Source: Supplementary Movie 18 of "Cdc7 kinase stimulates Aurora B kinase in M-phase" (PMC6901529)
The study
The authors ask whether Cdc7, a kinase known for starting DNA replication, also has a role in M-phase and the spindle assembly checkpoint. They use kinase assays, inhibitors, cell lines with reducible Cdc7 and time-lapse imaging of human cells.

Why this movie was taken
It belongs to a set (Movies 13-18) of human HCT116 cells, AID-mClover-Cdc7 clone #2, in which Cdc7 carries a degron tag so that auxin (0.5 µM) triggers its degradation. Cells were released from a thymidine block for about 7.5 h before treatment. Here they are in new medium with auxin, without nocodazole or paclitaxel; Movie 17 is the match without auxin. The frames are a single greyscale panel that looks like transmitted light; no fluorescent marker is evident. The printed clock, apparently h:min:s, runs from 00:00:00 to 06:24:35 over 40 frames, roughly 10 min apart. No scale is given. The identification rests on the caption number and file order.

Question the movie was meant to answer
How do cells treated with auxin, without a spindle drug, go through M-phase, and how long does each take from rounding up to the end of M-phase?

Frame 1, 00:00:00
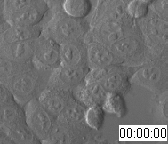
These HCT116 cells form a nearly confluent epithelial sheet, and most are still in interphase: they lie flat against their neighbours, with oval nuclei whose outlines and prominent nucleoli stand out by refractive relief, without any label. The thymidine block held them around the G1/S boundary and in S phase. About 7.5 h after release, many are probably in late S or G2, with replication largely behind them.

On entering mitosis, such a cell normally loosens its adhesions and stiffens its actomyosin cortex, so it rounds up, while its nucleoli and nuclear envelope disassemble. The spindle assembly checkpoint then delays anaphase until the kinetochores are attached, so time spent round is a readout of mitotic progress. Here auxin should direct degron-tagged Cdc7 to the proteasome, testing whether M-phase timing changes without a spindle drug. Cdc7 loss itself cannot be seen in these images.

A few cells are already raised. The smooth sphere with no visible nucleus is probably mitotic, and another rounded cell bears a central crease that could be a furrow or a chromosome plate. Two compact cells beside the cell-free gap, one rough and granular, could be mitotic, freshly divided or unhealthy. Cells already round now cannot give a full duration.

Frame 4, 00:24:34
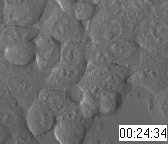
Cells are both leaving and entering M-phase in auxin. The smooth sphere without a visible nucleus was mitotic: by 00:04:32 two smaller rounded cells occupy its place, so it was probably close to anaphase at the start. Its daughters stay compact but roughen and settle by 00:24:34. The creased cell has flattened into the sheet, which fits the end of a division. The pair beside the gap lowers and spreads, favouring freshly divided daughters over dying cells, as cortical tension falls and adhesions re-form.

Meanwhile, a cell at one side of the sheet and another below the gap pair begin to round between 00:04:32 and 00:14:34. By 00:24:34 both are raised and smooth; the first has lost its long nucleolus, probably through prophase condensation and nuclear envelope breakdown. A large cell above it has also lost its visible nucleoli while still broad, perhaps an earlier stage of entry. The two rounding cells give usable start times. How far Cdc7 has been depleted this early is unknown.

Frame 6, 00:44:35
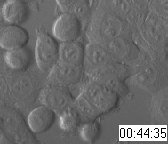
A synchronised wave of cells is entering M-phase in auxin, and one has probably completed a first start-to-finish division. The broad nucleolus-free cell rounds by 00:34:34, confirming it was in early entry. Two flat cells, above the central group and at the lower flank, lose their nucleoli by then while still angular, and are spheres by 00:44:35. A fourth, between the first two rounded cells, follows. Nuclear disassembly thus precedes full rounding, as expected if Cdk1 activity drives both adhesion loss and cortical stiffening. Retraction opens bare substrate between neighbours.

The cell that began rounding below the gap pair is replaced by two small, rough cells, probably daughters in or just after cytokinesis: roughly 20–40 minutes from rounding, given the gaps between images. The other early rounder remains undivided; its oblique internal band may be a metaphase plate.

The gap pair now lies flat, separated by a straight border with nucleoli visible, confirming post-mitotic nuclear reassembly. Nothing yet indicates arrest, but Cdc7 depletion may be incomplete.

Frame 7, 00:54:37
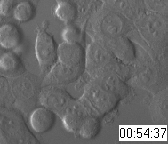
The wave now turns over: cells that rounded first are dividing while neighbours begin nuclear disassembly. The broad cell at the upper flank, which had already lost its nucleoli by 00:24:34, is now replaced by two smaller rounded cells. The sphere above the central group is also replaced by two rough cells, one beyond its old position and one behind. Both pairs are probably daughters just after anaphase and furrowing. Rounding to division took roughly 10–30 minutes in the first; the second divided within 20 minutes of becoming a sphere and 10–30 minutes after losing its nucleoli. The sphere at the lower flank stays smooth and undivided.

The two rounded cells at the side of the sheet have become rough. The lower one, which carried the oblique band, now looks about a quarter narrower, with a broad skirt and a blurred small body beside it, so it may have divided, although a tall cell leaving the focal plane would look similar.

Below the gap pair, the earlier daughters draw together and begin spreading. Meanwhile, a boxy central cell and one to its right lose their visible nucleoli and bulge, fitting mitotic entry. Nothing here suggests a metaphase delay, but without the untreated match, these times do not show that auxin shortens mitosis.

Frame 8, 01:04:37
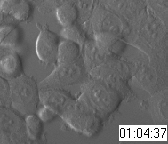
Another cell completes division in auxin. The smooth sphere at the lower flank is replaced by two small cells pulled apart along the sheet edge, so anaphase and furrowing probably occurred within this 10-minute gap. It became round between 00:34:34 and 00:44:35, giving roughly 10–30 minutes from rounding to division.

Earlier daughters are re-attaching. The pair at the upper flank draws together and roughens, the inner daughter of the pair above the central group stretches out, and the pair below the gap cells flattens, as falling cortical tension lets adhesions re-form.

The spindle-shaped cell beside the central group loses its nucleoli and swells while a thin tip stays attached, fitting entry into M-phase. The boxy cell beside it contracts into a smooth dome, supporting its entry. The cell to its right, which lost its nucleoli ten minutes earlier, draws in its body while a long, thin process, probably a retraction fibre, still ties it to the sheet; its stepped outline is probably overlap with a neighbour during rounding. Of the two rough cells at the side, one is crossed by a straight oblique line, either a new daughter border or a chromosome plate. No prolonged arrest is evident.

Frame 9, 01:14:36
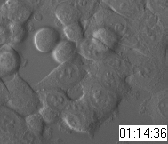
The two central cells that had begun mitotic entry now complete rounding in auxin. The spindle-shaped cell gives up its tapered, fringed attachments and becomes a smooth sphere, and its boxy neighbour draws up into a dome against it. Loss of adhesion lets cortical tension and probably osmotic pressure set their shape. Both reach this stage within about 20 minutes of losing their nucleoli, giving usable start times.

The cell to their right has finished drawing in and is one compact dome, still undivided. A straight oblique line crosses it: a furrow, a metaphase plate, or a border or fibre of an overlapped neighbour. At the side, the cell with the oblique line has been replaced by lower, rough material, favouring mitotic exit. Below it a round body persists inside a wider outline that still tapers to attachment points, so this may be the early rounder or a neighbour now rounding beneath one of its daughters.

Earlier daughters keep spreading at the upper and lower flanks. Below the gap pair, a nucleus with a nucleolus reappears, fitting interphase reassembly. A flat cell at the sheet edge has lost its distinct nucleoli, perhaps the next to enter.

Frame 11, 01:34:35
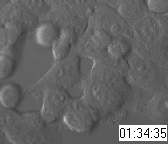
The second wave now divides in auxin, with furrowing much faster than the re-spreading that follows. The dome crossed by an oblique line splits by 01:24:37 into two small cells, 10–30 minutes after it drew in. They part almost parallel to that line, whereas a plate or furrow should lie across the division axis, so the line was more likely an overlapped border or fibre, unless the spindle turned. One daughter then flattens; the other stays compact and rough, perhaps because it re-attaches later. The boxy dome shrinks to a smaller, rough cell linked to another, probably its sister, though earlier daughters nearby make the pairing uncertain. If so, division came within about 20 minutes of rounding.

The neighbouring sphere remains undivided about 20 minutes after rounding, which is too short to call a checkpoint delay. The nucleolus-free cell at the sheet edge retracts into a sphere by 01:24:37, confirming entry, and one cell at the upper flank, far from the gap, rounds by 01:34:35. A neighbour there bulges only slightly and stays textured.

The round cell at the side is still a sphere at 01:24:37 and partly leaves view by 01:34:35. If it is the first rounder throughout, it has been round for at least an hour, longer than any other cell; its earlier shrinkage and regrowth make two successive cells equally plausible.

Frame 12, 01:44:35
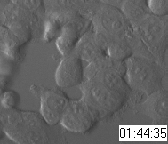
Mitotic exit and entry run side by side in auxin. The sphere that had stayed undivided at the corner of the gap is replaced by a narrow, rough cell pressed against another raised cell, probably its daughters, although an earlier daughter beside them makes the pairing uncertain. If so, it divided about 20-40 minutes after rounding, so its wait was not a prolonged checkpoint arrest. At the gap's far margin, another sphere becomes a much smaller, rough cell, fitting division, but no sister is clearly visible.

The flat cell between them enters M-phase: within 10 minutes it withdraws the long edge it had stretched along the gap, draws up into a smooth dome and loses its distinct nucleoli. Probably its focal adhesions disassemble as Cdk1 activity rises and the cortex tightens. This gives a fresh start time.

The compact, rough daughter in the sheet now lowers and widens, supporting delayed re-attachment rather than arrest. The sphere at the upper flank remains round.

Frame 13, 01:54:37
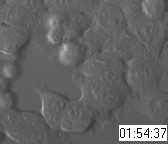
Mitotic rounding finishes in one cell while its neighbours reverse it. The dome that was retracting along the gap gives up its remaining contact with the lower sheet, leaving bare substrate behind, and draws up against the cells above as a taller, more compact, rougher body. This fits loss of adhesion plus cortical contraction. An early division, with the sister hidden in the adjoining mass, cannot be excluded, so its end time stays open.

The two raised cells above it now press together into a broader, textured mass, consistent with daughters re-adhering, though their pairing is still uncertain. The compact daughter in the sheet has lost its steep edge and flattened, so its re-attachment was merely slow. At the gap's far margin the small cell lowers, and where the side sphere had stood there is now a much smaller raised body, probably one daughter, so that cell too has left M-phase. An interphase cell below extends a pointed protrusion into the free space.

The sphere at the upper flank becomes rough and is crossed by an oblique ridge, possibly an early furrow, roughly 20–30 minutes after rounding began. No lasting arrest is apparent.

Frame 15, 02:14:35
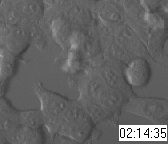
The cell that had withdrawn from the gap is probably in cytokinesis, while a fresh neighbour enters M-phase in auxin. The compact dome first narrows against the cells above it, then by 02:14:35 becomes an elongated body pinched between two lobes, with a bleb-like swelling at its outer end. This fits an actomyosin furrow with unstable polar cortex, and makes my suggestion of an earlier division less likely. Division came roughly 20–40 minutes after rounding began, though overlap with neighbouring daughters keeps the pairing tentative.

The sphere at the upper flank stays round at 02:04:35, then gives way to smaller, rough cells, probably daughters, about 30–50 minutes after rounding began.

Right of the central cells, a flat cell pulls in its margins by 02:04:35 and is a smooth sphere ten minutes later, baring substrate around it: another usable start time. Elsewhere daughters keep spreading, including the small cell at the gap's far margin. No prolonged arrest is apparent.

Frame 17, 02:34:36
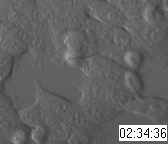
The sphere that rounded beside the right-hand sheet completes division in auxin. It is still a single, slightly smaller round body at 02:24:36, but ten minutes later two small cells lie apart along the sheet margin, one still domed and the other a low, creased lens. From first retraction, this took roughly 20–40 minutes, so its spindle checkpoint was probably satisfied promptly.

A second cell divides at the lower left. The broad cell has become a dome with an oblique internal band by 02:24:36, perhaps a metaphase plate or early furrow, and by 02:34:36 two compact, raised bodies take its place, probably daughters. Neighbours pull away, baring substrate. When it began entering M-phase is unclear, so its duration is only approximate.

The pinched cell at the gap loses its outer bleb and shortens into two adjacent lobes, strengthening the cytokinesis reading. Meanwhile, interphase cells above the gap push a thin, pointed lamella across the bare substrate. Still no prolonged arrest is apparent.

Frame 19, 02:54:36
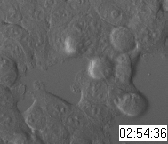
Three more cells enter M-phase in auxin. The flat cell at the right of the gap pulls in its free edge by 02:44:37, then becomes a compact dome by 02:54:36. In the sheet above, a cell that still has a visible nucleus and lies flat at 02:44:37 is a smooth sphere without one ten minutes later. The long cell at the right margin withdraws its whole extension in the same interval, leaving bare substrate and a large dome with a rough, lumpy flank, probably membrane folded or blebbing as the cortex contracts. These changes give fresh start times, the last two to within 10 minutes.

The newest right-hand daughters press together by 02:44:37. By 02:54:36 an elongated, lower body and a thin wedge remain there, probably the two spreading, although crowding by the new sphere blurs their identities. The lower-left pair flattens within 20 minutes. The pinched pair at the gap re-spreads unevenly: one lobe sinks into the sheet while the other stays a small, steep dome set back from the edge, probably a daughter slow to re-attach. Interphase cells meanwhile advance over the bare substrate, and the central gap loses over a third of its area in 20 minutes. No prolonged arrest is apparent.

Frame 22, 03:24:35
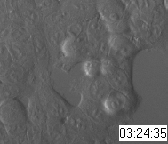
Three cells that entered M-phase together in auxin also divide together, all between 03:04:36 and 03:14:36, so their checkpoints were probably satisfied without much delay. The upper-sheet sphere separates across a dark cleft, the dome at the gap becomes two rough bodies, and the right-margin cell splits soon after showing a curved internal ridge, perhaps a plate or membrane fold. From the first retraction or rounding, that is roughly 10–30 minutes for the upper and right-margin cells and 20–40 for the gap cell.

Exit follows at uneven rates. By 03:24:35 the upper daughters and the outer right-margin one have lowered, while the gap pair stays more compact. The right-margin inner daughter shows a ring-like outline, probably a reforming nucleus. The previous right-hand daughters spread into a smooth free margin. Interphase cells close the gap's far end, and the open area shrinks by roughly two-thirds in 30 minutes.

The small dome above the gap stays steep until 03:14:36 and then begins to lower. It is probably the slower daughter of the earlier pinched pair, being smaller than the mitotic spheres, rather than a cell held in M-phase. A broad, smooth cell bulges at the lower left by 03:14:36 and is almost a dome by 03:24:35, probably entering M-phase.

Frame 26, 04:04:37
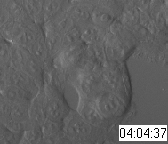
The mitotic wave subsides in auxin: by 04:04:37 no cell is clearly rounded, and the sheet is back to flat, adherent interphase cells. The last obvious entrant, the broad dome at the lower left, is still single at 03:34:35. By 03:44:35 it gives way to a smaller, rough body that flattens within 10–20 minutes, probably one daughter with its sister hidden or out of view. From first bulging that is roughly 20–40 minutes, again with no arrest.

Exit is slower than division. The gap pair loses its steep edges over about 30 minutes, and the right-margin inner daughter spreads into a broad cell with several elongated nucleoli, supporting its nuclear reassembly. The small dome above the gap also loses its steep edge without splitting, as expected of an earlier daughter re-attaching slowly, though mitotic exit without division cannot be excluded.

Re-spreading cells now narrow the gap to a slit. Their smooth, curved margins suggest actomyosin tension along the free edges.

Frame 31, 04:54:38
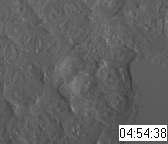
The sheet stays in interphase throughout this interval. No cell rounds or divides over these 50 minutes in auxin, and nucleoli remain visible in many flat cells, so most are probably in early G1 after the synchronised wave. A cell held by the checkpoint should still be a sphere, and none is present. That argues against lasting arrest among the cells seen entering here, but says nothing about any that failed to enter.

The cells now mainly restore the epithelium. Those bordering the slit advance gradually until its opposing edges meet by 04:34:34, probably through lamellipodial spreading and new cell–cell contacts; a small smooth pocket at 04:54:38 may be a thin lamella or a slight reopening. Beside it, two cells stay as low mounds. The lower one becomes more distinct yet shows a nucleus with nucleoli, favouring crowding or overlap over mitotic entry. At the outer margin, fine irregular protrusions reach onto bare substrate, but the main edge advances little.

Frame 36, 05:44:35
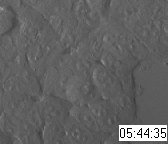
One cell at the upper-left edge of the view probably enters M-phase late in auxin, well after the main wave. A faint curved margin appears around it by 05:24:36, and by 05:34:38 it is a steep-sided dome with no clear nucleus. It is still single at 05:44:35, at least 10 minutes later. It may have been slower through S or G2 than the rest. Because it is cut off by the edge of view, rounding before death or detachment cannot be excluded, and its timing is too short to show a delay. A second cell, almost hidden at the lower edge beside the clock, raises a smooth flank between 05:14:36 and 05:34:38, then lowers somewhat by 05:44:35; this could be another late entrant, but too little of it shows to tell.

Elsewhere the interphase sheet keeps levelling. The upper low mound sinks into its neighbours between 05:14:36 and 05:34:38, and the lower one flattens more slowly with nucleoli visible, supporting crowding or slow spreading over mitotic entry. The pocket left in the old slit closes to a cell border. The outer margin loses its irregular protrusions and straightens with little advance, perhaps as actomyosin tension balances protrusion.

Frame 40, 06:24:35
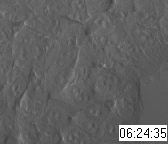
The late entrant at the upper-left edge probably completes M-phase, so it too escapes lasting arrest in auxin. Its dome gives way by 05:54:37 to a smaller, steep oval body, perhaps one daughter with its sister out of view, which lowers by 06:04:36 and merges into the flat sheet by 06:24:35. From full rounding to probable division is roughly 10–30 minutes, or 20–40 from the first curved margin. This weakens the death or detachment reading, though division itself is cut off by the edge of view. The smooth flank at the lower edge also settles, leaving flat cells with nucleoli there by 06:04:36.

The remaining cells are rearranging in interphase. The lower mound flattens, nucleoli still visible, while the border beside it draws out into a long, raised ridge, probably from overlap or tension between neighbours. The sheet advances slowly at the outer margin, filling in its concave corner with a thin, fringed lamella.

Cells that could be followed into M-phase thus generally left it within tens of minutes. Whether Cdc7 loss shortened that time needs the untreated match and confirmed depletion.

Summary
These HCT116 cells, released from a thymidine block and given auxin, pass through mitosis as a partly synchronised wave. Flat interphase cells lose their visible nucleoli, release their adhesions and round up, probably as Cdk1 activity dismantles the nucleus and focal adhesions (shown in other cells, PMC9106588) while the actomyosin cortex tightens. Spheres are then replaced by two smaller, rough bodies that flatten back into the sheet, some showing nucleoli again.

A few cells were already raised at 00:00:00. Entry was obvious from 00:14:34, and rounding and division overlapped until about 03:14:36, with bare gaps opening where cells retracted. The last entrant of the main wave gave way to a probable daughter by 03:44:35, and by 04:04:37 no cell was clearly round. The central gap was widest at about 02:24:36, had lost roughly three-quarters of its area by 03:14:36 while cells were still dividing, and its edges met at about 04:34:34, with a small pocket lasting until about 05:24:36. One late cell at the edge of view rounded by 05:34:38 and had probably divided by 05:54:37. Cdc7 itself was never visible.

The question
The movie answers this partly. Auxin-treated cells rounded, divided and re-spread, with no lasting arrest among those seen entering. Ten-minute sampling brackets most rounding-to-division times at 10–30 or 20–40 minutes, the longest clear case at 30–50, and re-spreading often took another 10–30 or more. The clearest cases are the lower-flank sphere (00:44:35 to 01:04:37), the right-hand cell (02:14:35 to 02:34:36) and the upper-sheet and right-margin cells (02:54:36 to 03:14:36). One cell at the side may be an exception: if it is a single cell, it stayed round from before 00:24:34 to at least 01:34:35, but a change in its size near 00:54:37 allows two successive cells. Crowding and uncertain sister pairing blur each value, and cells already round at the start give none. In the matched field without auxin (Movie 17), cells also round and divide over tens of minutes, so these two fields do not by themselves show a difference. Degron-tagged proteins in human cells often have half-lives of 20–40 minutes in auxin (PMC7659001), so the earliest divisions here may have had only partial Cdc7 loss. Deciding whether Cdc7 loss shortens M-phase needs many cells per condition, finer sampling, confirmed depletion and counts of cells that never entered.

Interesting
1. Nucleoli disappeared while several cells were still broad or angular, before full rounding. Nuclear disassembly may precede adhesion loss, or rising cell height may simply hide nucleoli. Confidence is moderate. Label nucleoli, nuclear envelope and paxillin, and image every minute.

2. Some probable sisters re-spread unevenly: one flattened while the other stayed compact, as after the 01:24:37 division and in the pair at the gap after 02:34:36. Unequal inheritance of adhesion remnants or local crowding could explain this. Confidence is low to moderate, because pairing is uncertain. Track membrane-labelled sisters on isolated adhesive micropatterns, with an adhesion marker.

3. Mitotic retraction opened gaps in the sheet, yet the central gap closed mostly between 02:24:36 and 03:24:35, while neighbouring cells were still dividing; only its last slit closed after the wave. Interphase cells and re-spreading daughters may repair the epithelium as fast as rounding opens it, by protrusion and edge tension. Confidence is high for the timing and low for the mechanism. Image actin and E-cadherin, inhibit Rac or myosin separately, and compare with non-dividing sheets.

